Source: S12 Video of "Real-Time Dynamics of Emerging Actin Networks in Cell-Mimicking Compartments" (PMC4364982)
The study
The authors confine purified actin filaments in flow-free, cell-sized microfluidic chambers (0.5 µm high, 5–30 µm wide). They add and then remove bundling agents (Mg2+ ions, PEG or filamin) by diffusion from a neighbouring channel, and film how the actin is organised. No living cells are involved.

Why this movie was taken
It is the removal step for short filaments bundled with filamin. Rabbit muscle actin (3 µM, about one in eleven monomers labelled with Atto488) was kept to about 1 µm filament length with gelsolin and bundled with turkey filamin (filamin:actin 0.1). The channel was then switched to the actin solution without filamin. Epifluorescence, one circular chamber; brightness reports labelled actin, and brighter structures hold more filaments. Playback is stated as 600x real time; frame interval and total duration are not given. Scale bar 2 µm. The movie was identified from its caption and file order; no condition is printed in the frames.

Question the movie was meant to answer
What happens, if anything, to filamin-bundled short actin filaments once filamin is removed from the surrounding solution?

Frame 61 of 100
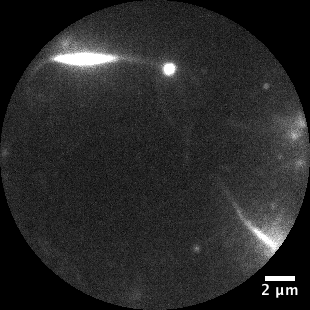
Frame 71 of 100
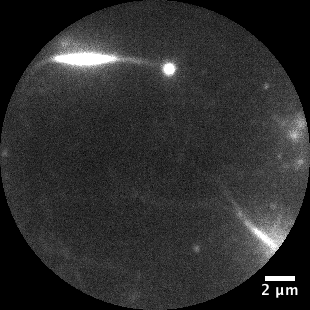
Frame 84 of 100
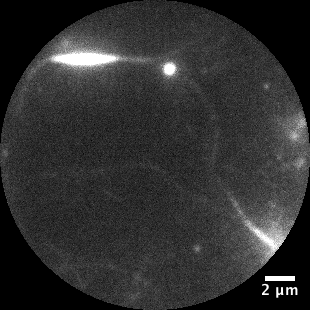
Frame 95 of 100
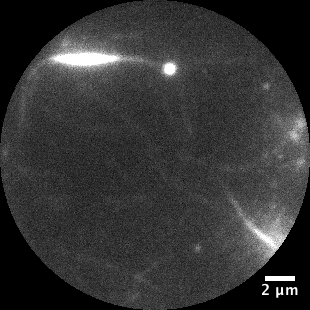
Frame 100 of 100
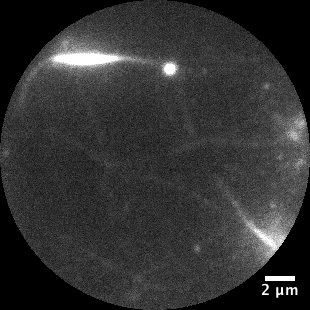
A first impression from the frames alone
Actin accumulates selectively at the spindle's tips, forming tails that brighten and lengthen. Seen: the tip strands are faint at frame 49 and clear by frames 77-100, and the outer tail comes to curve along the wall for several micrometres. The spindle's flanks do not widen over the same frames. Inference: tips may capture incoming filaments because incoming ends align there and retained filamin is exposed, or filaments may be squeezed or slide out of the core. Gelsolin-capped barbed ends make simple elongation less expected, though not excluded. Growth at a time when crosslinker is being withdrawn is the opposite of simple dissolution. A faint strand near the outer tip is already visible at frame 3, so part of the tail may pre-exist.

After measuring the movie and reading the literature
One actin spindle kept growing at its tips
In one chamber, after filamin was withdrawn from the surrounding solution, one thick spindle of short actin filaments did not dissolve and gained actin at both pointed ends but not measurably along its sides; why is untested.

What could not be tested comes first: where the added actin comes from, and how it joins. The file has one colour, a saturated core and no frame interval, and no other movie has the same condition. What follows concerns 1 spindle in 1 movie.

The paper uses this movie to say that filamin-bundled short filaments do not come apart when filamin is withdrawn. The spindle does not come apart, but it gains actin at 2 of 2 tips.

The main hazard is focus. Frames 4-35 are mostly blurred and snap into focus at 36-37, which by itself makes tails appear. I compared sharp frames, using a stationary punctum as a gauge. The inner tail is 5 grey levels in frames 1-3, 20 in 37-49, 52 in 61-75 and 61 in 88-100, with a dip around 82-87. The punctum stays sharp and dims about 15%. The wall tail extends from its base to about 4 um; the mirrored wall stays near zero. Growth begins before frame 49, earlier than the first reader stated, and is partly stepwise.

Subtracting frames 38-49 from 88-100 leaves flanks within about 3.5 grey levels while the tips gain 11-52; width is constant. Gain hidden in the saturated core, or masked by bleaching, cannot be ruled out.

Several measurements speak against a general rule. The second bundle does not clearly repeat: its middle rises 21 to 27, its outermost part and base fall. The inner tail rises before most of the background does. In S9, with filamin present, the spindle thickens by about half with roughly constant tails, but also lengthens by 9%, so a switch from sideways to tip growth is only a hypothesis from one chamber each.

The wash still contains 3 uM labelled actin, and diffuse actin and loose strands increase later. Supplied actin joining at the ends, by elongation or docking, is my best reading, at about 0.5. Sliding out of the core, residual filamin, and settling of swinging strands remain open.

Other removal movies dissolve (S5, S11) or fade (S6), under different conditions.

The source paper neither reports nor plots the growth: no filamin removal panels, and rate constants set to zero. The nearest result that I opened is one-ended elongation of fascin bundles of short filaments after monomer is added (PMC9479110). What is left as new is growth at both tips of a gelsolin-capped filamin spindle during withdrawal, seen once.

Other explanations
1. Filaments slide or are squeezed out of the core. For: the inner tail grows early; tails swing, then tighten. Against: flank and halo change by at most about 3.5 grey levels, though bleaching and the saturated core weaken this. Summed gain in the two tail areas is about 39,000 units (partly diffuse), 20% of a clipped lower-bound core mass of 192,000; the true fraction may be far smaller. About 0.25.
2. Residual filamin still bundling filaments, i.e. a tail of the formation step. For: the switch time is not visible, and S9 also lengthens by 9%. Against: S9 widens, S12 does not; different chambers, n=1 each. About 0.15.
3. Swinging strands that came to rest or docked, raising the averaged line without much new mass. For: swinging in frames 37-55 and a step at frames 75-77. Against: summed inner-area signal rises 19,600 to 36,200, though diffuse light contributes. About 0.07 as the whole cause; likely a contributor.
4. Focus or exposure. Explains the jump at 36-37, not 37-100 (stable punctum) nor frames 1-3 (sharp, almost no inner tail). About 0.03.

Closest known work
PMC9479110 (opened): fascin bundles of short filaments elongate at one end when monomers are added. Same: preformed bundles of short filaments extend from an end with fresh actin. Differs: formin at free barbed ends, fascin still present, one growing end. Left as new: tail growth at both tips of a gelsolin-capped, filamin-bundled spindle while filamin is withdrawn, seen once. PMC4364982 (source, opened): stability only. PMC11322001, PMC4995677, PMC10901743 (abstracts only): tactoid-shaped bundles or droplets of other fibres; the abstracts do not mention tip growth after crosslinker removal. Filamin-actin tactoid work that I recall was not returned by searches and remains untested.

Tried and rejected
First spot fits were misplaced, discarded and redone. Focus as cause: rejected for frames 37-100. Global brightening: rejected by local background subtraction, mirrored-wall control and null lines. Drift: 0 px. Second bundle as a replicate: failed. S9 as proof of a switch from sideways to tip growth: weakened, since S9 also lengthens. Mass balance: undecided, core saturated. Rate per minute: not computed, frame interval unknown. The first reader's frame-3 strand is a faint transient; the far wall segment is at zero in frames 1-3.

